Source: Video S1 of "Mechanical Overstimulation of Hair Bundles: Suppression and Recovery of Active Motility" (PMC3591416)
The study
The authors use a glass probe on a piezoelectric stimulator to impose large, prolonged deflections on single hair bundles of the bullfrog sacculus, kept in vitro in a two-compartment chamber (artificial perilymph below, endolymph above). The otolithic membrane is removed. Only bundles that oscillated spontaneously before stimulation were studied.

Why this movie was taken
It is an example of the stimulation and the period after it. Top: view from above of one hair bundle and the stimulus probe, in greyscale light microscopy with no fluorescent marker; scale bar 2 µm. The caption does not say which object is which. Bottom: plot of the tracked bundle position (amplitude, nm) against time (ms); positive is towards the kinocilium. The pink band marks the stimulus, which lasts one second in total and ends at -5 ms; tracking starts at 0. Filmed at 1000 frames per second, every 10th frame shown (10 ms apart), played slowed.

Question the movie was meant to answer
What do the position and motion of the bundle do once the stimulus ends?

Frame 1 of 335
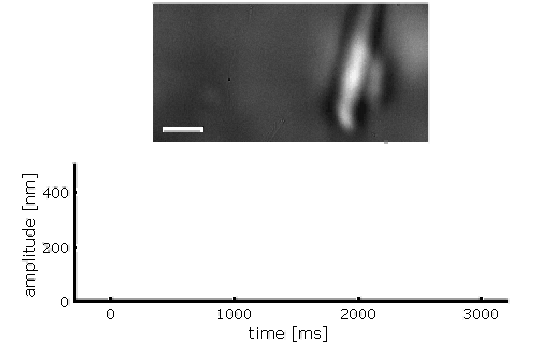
A single hair bundle on a bullfrog saccular hair cell is probably being held far from its resting position, with its active movement overridden by a glass probe. The bundle is a staircase of actin-filled stereocilia beside one kinocilium. Tip links join neighbouring rows, and pushing the bundle towards the kinocilium tensions them and opens transduction channels, admitting K⁺ and Ca²⁺ from the endolymph. In work on this preparation, myosin motors at the upper tip-link ends slip or climb to reset tension. With Ca²⁺ feedback and the nonlinear stiffness of channel gating, this adaptation makes a bundle freed from the otolithic membrane oscillate spontaneously, as this one did beforehand.

The experiment asks how that machinery copes with a long, large deflection: whether the bundle returns to its old position at once, and whether it still oscillates.

The frame shows a bright elongated structure running in from one edge, with a smaller, fainter one against it. They lie close enough for contact, but unlabelled contrast does not settle which is probe and which is bundle. The plot is still empty; its axis begins about 300 ms before tracking, inside the one-second stimulus, so I infer loading is under way. One still frame cannot show the deflection's size or tip-link tension.

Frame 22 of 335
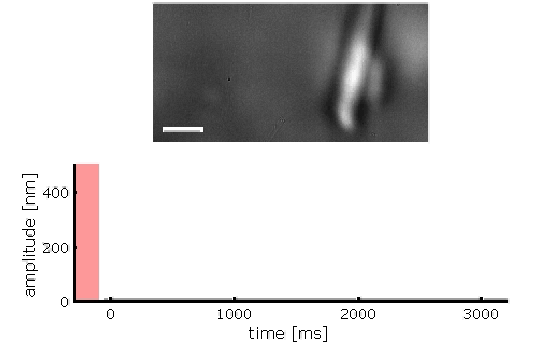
The hair bundle is still under its imposed load: the stimulus band has now advanced to about -90 ms, confirming the earlier inference that the deflection was already under way. Over these roughly 200 ms the two contacting structures keep the same shape and spacing, each holding its position to within about 5 nm. Spontaneous oscillations in this preparation are typically 20-100 nm (PMC3313926), so the probe has probably clamped the bundle and halted them, although no position is plotted yet.

A still bundle need not be inactive inside. If the push is towards the kinocilium, which these frames do not establish, sustained tip-link tension and Ca²⁺ entry would probably make the adaptation motors slip down the stereocilia, relaxing the links. In other work slow adaptation takes 10-30 ms (PMC12133660), so after some 900 ms of loading much of that resetting could already have occurred, hidden until release.

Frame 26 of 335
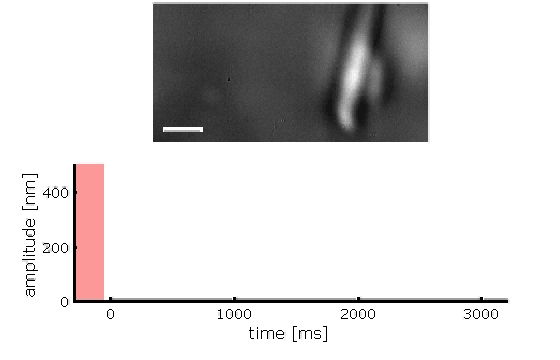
The hair bundle is still held in its deflected position, about 50 ms before tracking begins and so within the last twentieth of the one-second stimulus. Over these 40 ms neither of the two touching structures visibly shifts, bends or separates from the other, so the bundle shows no sign of slipping off the probe or giving way under the load.

That stillness says little about the adaptation motors. If the probe is much stiffer than the bundle, as is probable for an imposed deflection, it fixes position. Any motor slippage or tip-link relaxation would then lower the force the bundle exerts on the probe without moving the bundle, and force is not recorded here. The internal changes can show as movement only once the probe lets go.

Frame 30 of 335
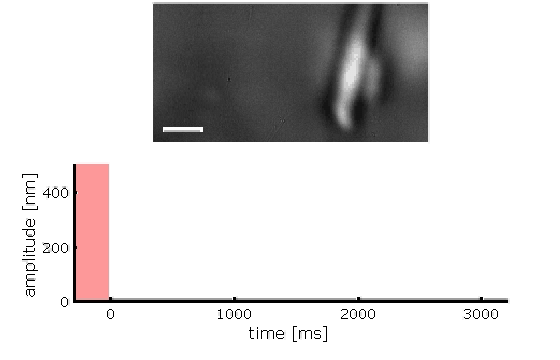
The bundle's held position has probably begun to change at the very end of the stimulus. For 30 ms nothing moves, and then, within one 10 ms step, both contacting structures shift together by very roughly 0.1 µm, the brighter one leading and the fainter one following without opening a gap. The stimulus band has reached about -10 ms, so the shift may be the start of the probe's withdrawal, with the bundle still in contact. Image refresh in the compressed video could, however, make a gradual drift look like one step.

If this is unloading, the bundle is probably following the probe by elastic recoil: stereocilia pivot at their narrow actin rootlets and, with the stretched links, store energy when deflected. Adhesion to the glass could also drag the bundle along. Shared movement cannot separate these, and it cannot show any reset of the adaptation motors. That needs the position of the freed bundle, which has not yet been plotted.

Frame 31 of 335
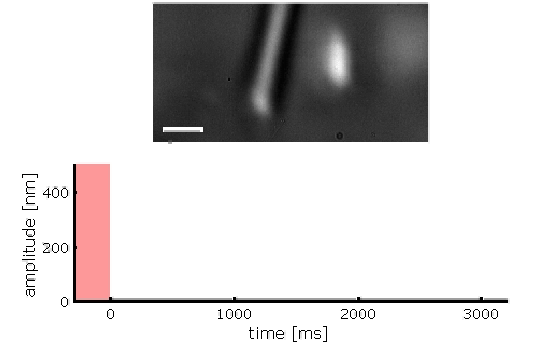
The hair bundle has been released and has sprung most or all of the way back. Within this 10 ms step, as the stimulus band reaches its end, the shaft entering from the edge withdraws by about 4 µm, identifying it as the probe. The isolated bright oval left behind is the bundle. How far it recoiled is uncertain. If the fainter structure was the deflected bundle, it moved nearly 2 µm the same way. But under load the shaft was much brighter than the bare probe along a stretch about as long as the bundle, so part of the bundle may have overlapped it, and the recoil could have been as little as about 0.7 µm. The clean gap argues against lasting adhesion to the glass.

Recoil this fast is probably mostly passive: bent stereociliary rootlets and stretched links release stored energy against little fluid drag, although flow behind the probe may contribute. Adaptation motors are too slow to have reset fully in this time. If they slipped during the hold, the tip links may now be slack and the transduction channels mostly closed, leaving the bundle offset. Without a pre-stimulus position or a plotted trace, that offset cannot yet be judged.

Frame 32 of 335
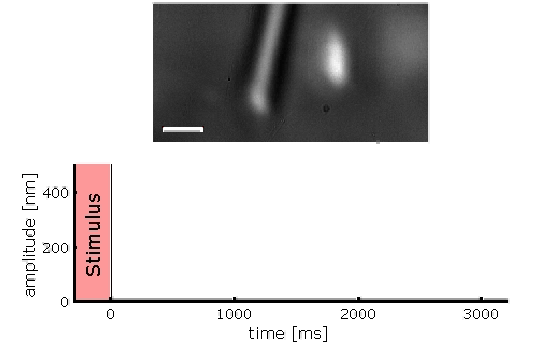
The bundle is still settling: after the main recoil it moves about another 0.1 µm in the same direction over this 10 ms, so "most of the way back" fits better than "all". It moves as a whole, without a change in its slant.

A bundle this stiff in water should recoil passively in about a millisecond or less, so this tail probably reflects something slower. The links between stereocilia may relax viscoelastically, or adaptation motors may have begun to climb and retension slack tip links. Fluid could also carry the bundle: the probe is still settling by slightly more than the bundle moves, and a small particle passes at roughly 150 µm/s, so the fluid is probably still flowing. Bullfrog bundles have a stiffness of a few hundred µN/m or more (PMC7720144), so drag at that speed should displace one by only tens of nanometres.

Time zero has been reached and the stimulus band is complete, but no trace is drawn yet. The bundle's offset from rest and any return of oscillation remain unknown.

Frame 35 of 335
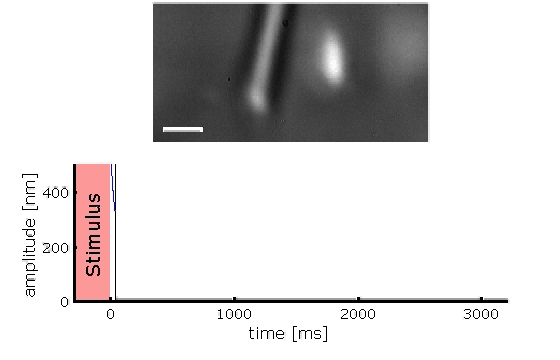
The bundle is creeping back towards the side it was pushed from, well after the elastic recoil should have finished. The trace has begun and falls from above 500 nm to roughly 330 nm by about 35-40 ms, slowing only a little, while the bundle image shifts a similar distance. Because the bundle moves in the negative direction as it recovers, the push was towards the kinocilium, settling the earlier doubt: it would have tensioned the tip links and favoured Ca²⁺ entry.

The probe also creeps the same way, by about 80 nm, but it is nearly 4 µm from the bundle and moves only a few µm per second, too slowly to pull the bundle along by drag. The particle drifting past until about 40 ms shows that faster flow persists and may add a little. Myosin motors that slipped during the hold are probably climbing again, retensioning the links and pulling the bundle back. With the usual geometry, about 0.1-0.2 nm of link movement per nanometre of bundle movement, this needs only tens of nanometres of climbing. Viscoelastic relaxation of rootlets or links remains equally possible. No oscillation is visible yet, but this interval is too short to judge.

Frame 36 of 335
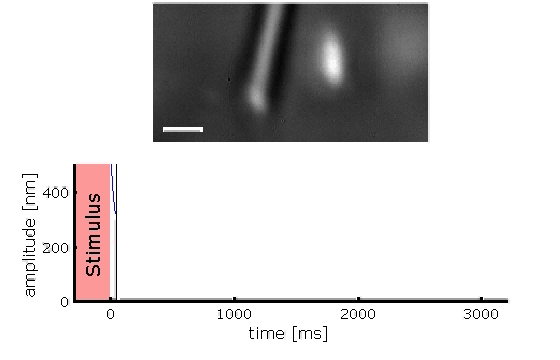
The bundle's return is probably slowing while it is still well short of the plot's zero. The trace drops only about another 10-20 nm over this 10 ms, to roughly 310-320 nm, whereas it had been falling by around 50 nm per 10 ms. The bundle image barely shifts, and the probe creeps only about 15 nm, so withdrawal of the glass is not driving the remaining motion.

A fast phase giving way to a slower one is what either candidate predicts. Viscoelastic links and rootlets would slow as their stored strain runs down. Climbing motors would slow as retensioned tip links load them and reopening channels admit Ca²⁺, which favours slipping. One short step, read from a coarse plot, cannot separate these, nor rule out a brief pause. Whether zero marks the bundle's original resting position is not stated, so the true offset remains uncertain. No reversal that would suggest oscillation has appeared.

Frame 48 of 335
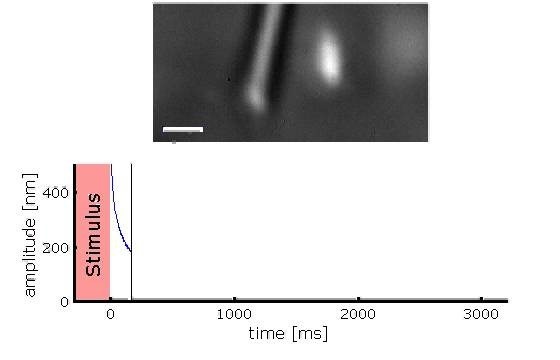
The hair bundle keeps moving back, more and more slowly, and has not yet resumed oscillating. It falls from about 315 nm to 185 nm over roughly 120 ms. The rate drops from nearly 20 nm per 10 ms to about 5 nm, so the slowing seen earlier was a real trend and not a brief pause. The distant probe still creeps the same way, by about 70 nm, but too slowly to drag the bundle.

Spontaneous oscillations in this preparation characteristically run at 10-80 Hz with swings of 20-100 nm (PMC3313926), so one or more cycles could have fitted here. The trace shows only nanometre-scale jitter on a smooth decline. The bundle is probably outside the range where channel gating and Ca²⁺ feedback make it unstable, perhaps because tip links loosened by motor slippage are not yet tense enough. Ca²⁺ accumulated during the deflection is another proposed cause of this quiet period (PMC9275149).

Slow adaptation by the motors takes about 10-30 ms (PMC12133660), so a decline lasting well over 100 ms is slower than simple motor climbing would give. Climbing limited by lingering Ca²⁺, or viscoelastic relaxation, would fit better. The bundle may be nearing an offset plateau or entering a slower phase.

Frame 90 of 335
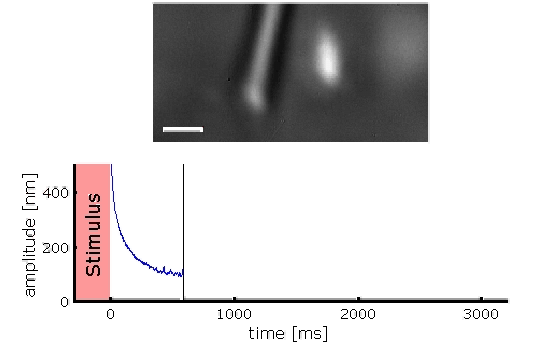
The bundle is probably regaining its active motion while its return slows to a near-plateau. It falls from about 185 nm to roughly 100 nm by 500-590 ms, dropping about 70 nm in the first 200 ms and little thereafter. The earlier smooth decline gives way near 430 ms to a spike of about 20-25 nm towards the kinocilium, followed by smaller, irregular ones. The first spike clearly exceeds the earlier jitter, though the smaller ones could be noise. In related experiments with longer deflections, most bundles also resumed oscillating after about 0.4-0.5 s (PMC9275149).

The probe creeps by about 60 nm in the same direction, and a blurred neighbouring structure also shifts by some tens of nanometres. Part of this slow fall may therefore be shared movement of tissue or apparatus. Smooth drift of that kind, or viscoelastic relaxation, can explain the decline but not repeated reversals. Climbing motors could explain both: as they retension the links, channels approach their opening threshold. A group opening together would relax the links and let the bundle jump forwards, then Ca²⁺ entry would favour reclosure and return. Brief jumps from a lower baseline suggest mostly closed channels, near the edge of instability. Sustained oscillation is not yet established, and passive creep may still contribute.

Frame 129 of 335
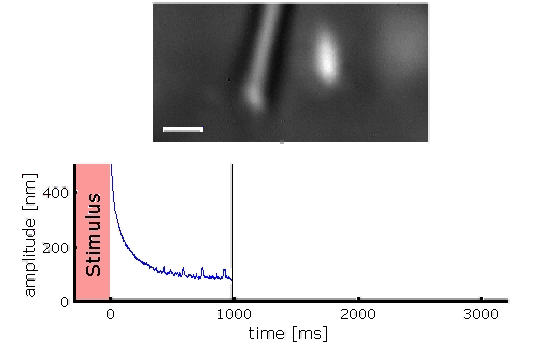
The hair bundle is now making distinct, recurring active jumps, so the tentative spikes look like the start of recovered oscillation. Excursions towards the kinocilium stand out near 430, 590, 740 and 920 ms, roughly 150-180 ms apart, and they grow from about 20-30 nm for the first two to 30-37 nm for the last two. The latest are broader, lasting perhaps 20 ms, and the last is nearly flat-topped. Meanwhile the baseline creeps only from about 100 to 80 nm, and the probe moves by less than 20 nm, smoothly.

Flat tops suggest a bundle switching between two states, probably transduction channels mostly closed at the baseline and a group open together at the peak, with Ca²⁺ feedback and motor slippage ending each visit. Simple passive relaxation would not produce this. The growth suggests that more channels are being recruited together as the links regain tension. Long closed intervals fit tip links still slightly under-tensioned, with climbing motors slowly bringing the channels to threshold. Noise-triggered jumps near that threshold remain possible, since three intervals cannot establish a regular rhythm. The original position and oscillation rate are not shown, so recovery cannot be called complete.

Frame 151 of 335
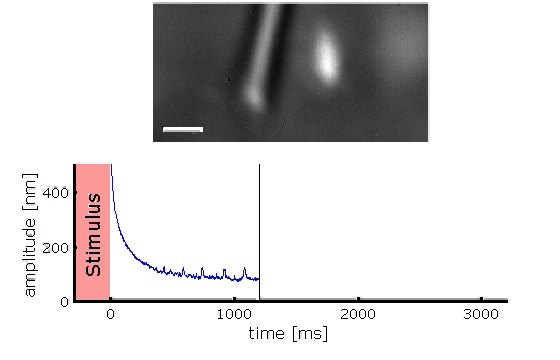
The bundle makes another active jump towards the kinocilium, peaking near 1085 ms and then returning to about 80 nm. It comes roughly 165 ms after the last, within the earlier 150-180 ms spacing. Four similar intervals, near 6 Hz, now favour a slow oscillation over random threshold crossings, though five events are few.

The approach is informative: the bundle sags to about 75 nm, turns, rises gradually for a few tens of milliseconds and then jumps some 40-50 nm. Climbing motors would pull a bundle with mostly closed channels negative as they tension the tip links, which fits the sag. The rise probably marks the first channels opening and slackening the links, until enough open together to drive the jump, though noise could shape one such ramp. The baseline hardly falls, so position is recovering far more slowly than activity. The longer quiet periods suggest the bundle still sits mainly on the closed-channel side.

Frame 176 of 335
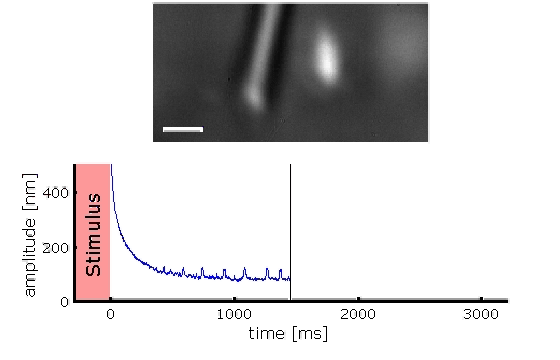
The bundle keeps making active jumps towards the kinocilium, and the wait between them may be starting to shorten. Two more, of about 35-40 nm, peak near 1265 and 1375 ms. The first follows its predecessor by about 180 ms, the second by only about 110 ms, so the rhythm is less regular than my previous note suggested. The size and brief duration of the jumps change little, as expected if a group of transduction channels opens together in a nearly all-or-none way while the time to reach threshold varies.

The baseline stays near 80 nm and the probe does not move, so no visible position change explains the shorter wait. Climbing motors may be bringing the tip links to opening tension sooner, although thermal noise could trigger one early jump. The trace is nearly flat before the 1265 ms jump, so the earlier gradual ramp is not a required prelude. Activity is persisting, but one short interval cannot establish acceleration.

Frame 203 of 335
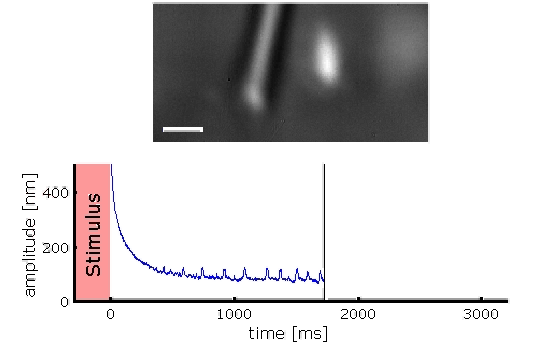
The bundle's active jumps are coming faster, continuing the shorter wait seen last time. Three more jumps towards the kinocilium peak near 1500, 1590 and 1700 ms. The last four intervals are therefore about 80-140 ms, against mostly 150-180 ms before, so the mean rate has risen from near 6 Hz to roughly 9 Hz. The spread is wide and four intervals are few, so a steady acceleration is not established.

The bundle also now sags to about 70 nm before the first and third jumps, slightly below its 80 nm baseline. Climbing motors could cause both changes: tensioning the tip links pulls the bundle negative while bringing the channels to their opening threshold sooner. The middle jump is smaller, perhaps 25-30 nm, and follows the shortest wait, so fewer channels may have opened together or resetting may have been incomplete; noise could also explain a single weak event.

The probe stays still, so it is not pacing the jumps. The bundle still spends most of its time near the lower, probably closed-channel position, and its overall position has barely changed.

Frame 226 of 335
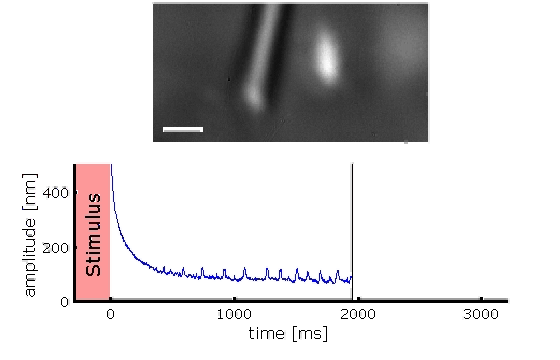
The bundle keeps oscillating actively, but it has not sped up further. One full jump of about 40-45 nm towards the kinocilium peaks near 1840 ms, roughly 140 ms after the last. Since 1265 ms the intervals have varied between about 80 and 140 ms, still shorter than the original 150-180 ms.

A small bump of about 15-20 nm near 1770 ms may explain the longer wait. A few transduction channels may have opened without recruiting the rest, admitting enough Ca²⁺ to make the motors slip slightly and delay the next full opening; noise could also produce it. The bundle then sags to about 65-70 nm before the full jump, as expected if motors climb and retension the links first.

Between jumps the bundle lies near 70-75 nm, only marginally lower than before, with the probe still. A rise to about 90 nm at the trace's end may begin another jump, but its outcome is not yet visible.

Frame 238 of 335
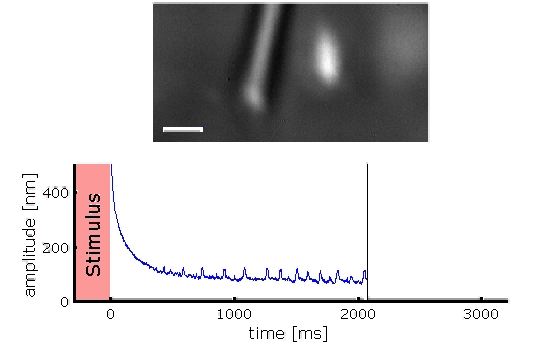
The bundle's last rise failed to become a full jump: it stalled at about 90 nm near 1940 ms and fell back. The bundle then sagged to about 65-70 nm over some tens of milliseconds before jumping about 45 nm towards the kinocilium near 2050 ms, and by the end of the trace it is already returning.

This is the second small bump followed by a late full jump. At roughly 210 ms since 1840 ms, the wait is the longest of the recovery so far, so full jumps are no longer consistently more frequent than at first. The repeat modestly strengthens the idea that a partial channel opening admits enough Ca²⁺ to make the motors slip a little, so that they must climb again before most channels can open together. Noise, or low-amplitude cycles mixed with full ones, remains possible.

The probe stays still, and the bundle between jumps lies near 70 nm, still slightly offset from the plot's zero.

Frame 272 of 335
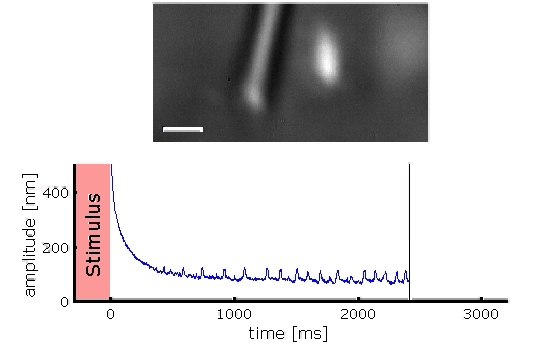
The bundle is making full jumps more often than at any point so far in the recovery. Four more jumps towards the kinocilium peak near 2140, 2220, 2310 and 2380 ms, roughly 65-100 ms apart, or about 12 Hz against 6 Hz at first. All reach about 35-45 nm with no failed rise between them, so channels now seem to open together on nearly every cycle.

The underlying cycle may not have changed as much as the full jumps suggest. If the small bumps near 1770 and 1940 ms count as weak cycles, the bundle has been cycling every 65-115 ms or so since about 1590 ms, and what differs now is that no cycle fails. That favours mixed-amplitude oscillation over motor resetting as the cause of the long waits.

The jumps stay brief, about 20 ms, so mainly the lower, probably closed-channel phase has shortened since the first second. Motors may be reaching opening tension sooner because average tip-link tension is creeping up, or because Ca²⁺ accumulated during the stimulus is clearing. The baseline stays near 70 nm, so activity is still recovering ahead of position.

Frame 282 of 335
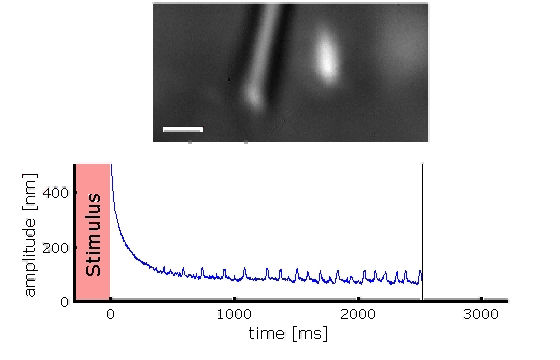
The bundle completes one more active cycle, but more slowly than the last few. After the 2380 ms jump it falls to about 65-70 nm, stays there for several tens of milliseconds, then jumps some 45 nm towards the kinocilium near 2500 ms and is already returning as the trace ends. The wait of roughly 110-120 ms compares with 65-100 ms just before. The cycle remains irregular, though still mostly faster than at first.

No clear failed rise fills this wait, so a partial channel opening is not needed to lengthen a cycle. The bundle probably returned with its tip links a little slacker, perhaps because more Ca²⁺ entered and the motors slipped further, leaving them longer to climb before the channels could open together. Thermal noise shifting the moment of threshold crossing explains one long interval equally well. The jump itself keeps its size, and the still probe is not pacing it.

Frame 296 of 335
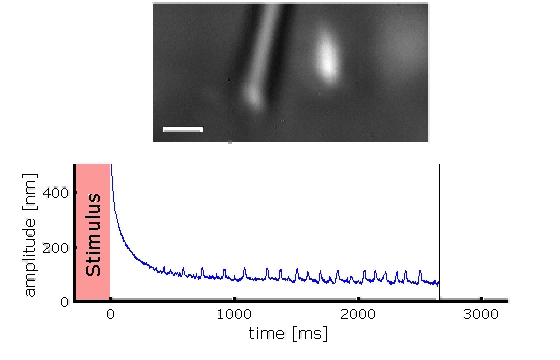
The bundle has paused: after the 2500 ms jump it returns to about 70 nm and makes no full jump for the remaining 150 ms or so, with only nanometre-scale jitter. This wait already matches the slow intervals of early recovery, so the 12 Hz run near 2140-2380 ms now looks like a burst within an irregular rhythm, not a settled faster rate.

Near the end the bundle sags to about 60-65 nm, among its lowest positions so far, then turns up slightly. Motors climbing while most transduction channels stay closed would pull it negative like this, and the upturn may be the first channels opening, but it is too small to tell from noise. The pause probably reflects a bundle still close to the edge of instability, where small differences in Ca²⁺ or tip-link tension, or thermal noise, can delay the next collective opening. The probe has not moved, so it does not explain the silence.

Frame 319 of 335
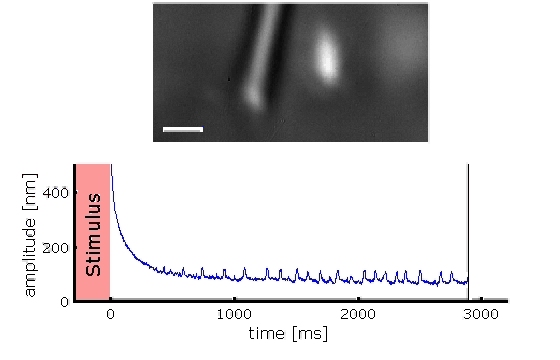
The pause was a long cycle, not a stop: the bundle resumes its active jumps, with peaks near 2670 and 2755 ms that rise about 40 nm towards the kinocilium. The sag to 60-65 nm and small upturn seen last time led straight into the first jump, which supports motors climbing and tensioning the tip links until the channels open together.

The waits are about 170-180 ms, then only 80-85 ms, followed by another quiet stretch of more than 100 ms. A rise to about 85-90 nm at the trace's end may become a full jump or fail. Short and long waits now alternate with no steady trend. In bullfrog saccular bundles the motors adapt in about 20 ms, but gating-spring modulation works over about 100 ms (PMC9275149), slow enough to vary the wait from one cycle to the next; thermal noise near threshold could give a similar pattern.

Between jumps the bundle lies near 65-70 nm, only about 10-15 nm lower than at 1000 ms, so activity has returned while a small offset from the plot's zero persists.

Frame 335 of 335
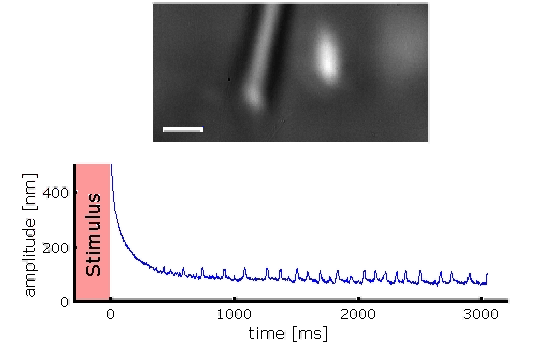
The hair bundle is still oscillating actively when the recording ends. The rise left open last time became a jump peaking near 2905 ms, slightly smaller than most at about 30-35 nm. The bundle then returns to about 60-65 nm, stays there for roughly 100 ms, and jumps steeply by about 35-40 nm towards the kinocilium near 3045 ms, where the trace stops. Waits of about 150 and 140 ms resemble early recovery, so the movie supports no lasting acceleration.

Overall, the bundle recoiled when released, crept back over several hundred milliseconds, and showed its first jumps after about 0.4 s. Climbing motors probably retensioned the tip links until the channels could again open together, with viscoelastic relaxation perhaps contributing to the creep. The repeated jumps beside a still probe show that the active machinery survived one second of overstimulation. A small, slowly shrinking offset from zero remains, and without the pre-stimulus trace, full recovery cannot be claimed.

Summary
A hair bundle balances tip-link tension, transduction channel gating and motor climbing or slipping, and this balance can oscillate. The probe held this bundle deflected and motionless, towards the kinocilium judging by its return, until -5 ms. On release it recoiled within 10-20 ms, mostly elastically, by somewhere between about 0.7 and 2 µm; overlap with the probe hides the exact distance. It then crept negative, from above 500 nm to about 315 nm by 50 ms, 185 nm by 170 ms and 100 nm by 500-590 ms. Climbing motors retensioning loosened tip links probably contributed, but slow adaptation takes about 10-30 ms (PMC12133660), so the long tail points to something slower as well, such as lingering Ca²⁺ or viscoelastic relaxation.

The first active-looking jump came near 430 ms, with clear jumps from 590 ms. They grew from 20-30 nm to mostly 30-45 nm over the first second and recurred towards the kinocilium, probably channels opening together, until the end near 3045 ms. Waits began at 150-180 ms, varied between 80 and 220 ms, shortened to 65-100 ms around 2140-2380 ms, then became irregular. Between jumps the bundle fell only from about 80 to 60-65 nm after 1000 ms.

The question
Partly answered. When the stimulus ends, the bundle recoils, remains offset towards the kinocilium, and returns over several hundred milliseconds, fast then slow. Oscillation is absent at first, then returns as irregular, brief jumps while the offset persists. A follow-up study of longer deflections in this preparation found the same temporary offset and quiet period (PMC9275149). Frames 30-32 show release, frames 35-90 the slow return and first spike, and frames 129-335 the sustained jumps.

The movie does not show whether recovery is complete. It contains no pre-stimulus oscillation, the meaning of zero is not stated, and the bundle was still drifting slightly at the end. Its 6-12 Hz jumps are slow for a preparation whose bundles characteristically oscillate at 10-80 Hz (PMC3313926). The withdrawn probe crept the same way by about 0.2 µm over the first half second or so. It was too far and too slow to drag the bundle, but part of the late slow fall could be shared drift of tissue or apparatus. The jumps cannot be. The mechanism is also inferred, since neither channel current nor tip-link tension was recorded. This is one bundle and one stimulus.

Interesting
1. Activity returned before position, with jumps riding on a 60-100 nm offset. The timing is clear; the cause is not. Motors may restore enough tension for gating while other strain relaxes slowly. Cutting tip links with BAPTA, then repeating the deflection, would show how much creep needs no tip links.

2. Jumps were brief, about 20 ms, and long lower phases separated them, while their size roughly doubled in the first second and then stayed mostly at 30-45 nm. This suggests mostly closed channels that open collectively, with more recruited as tension returns; I am moderately confident. Recording transduction current alongside position would test it. A small steady bias towards the kinocilium should lengthen the open phases if the tip links are under-tensioned.

3. Waits varied about threefold, with small failed rises near 1770 and 1940 ms. Counted as weak cycles, these make the rhythm between about 1590 and 2380 ms more even, so failed jumps, more than a changing cycle, may explain the longest waits then. Partial channel opening, slow Ca²⁺ changes or thermal noise could explain them, and confidence is low. Longer recordings before and after stimulation, with interval statistics at different endolymph Ca²⁺ levels, could separate these. Blocking channels with gentamicin would test whether the small rises need gating.

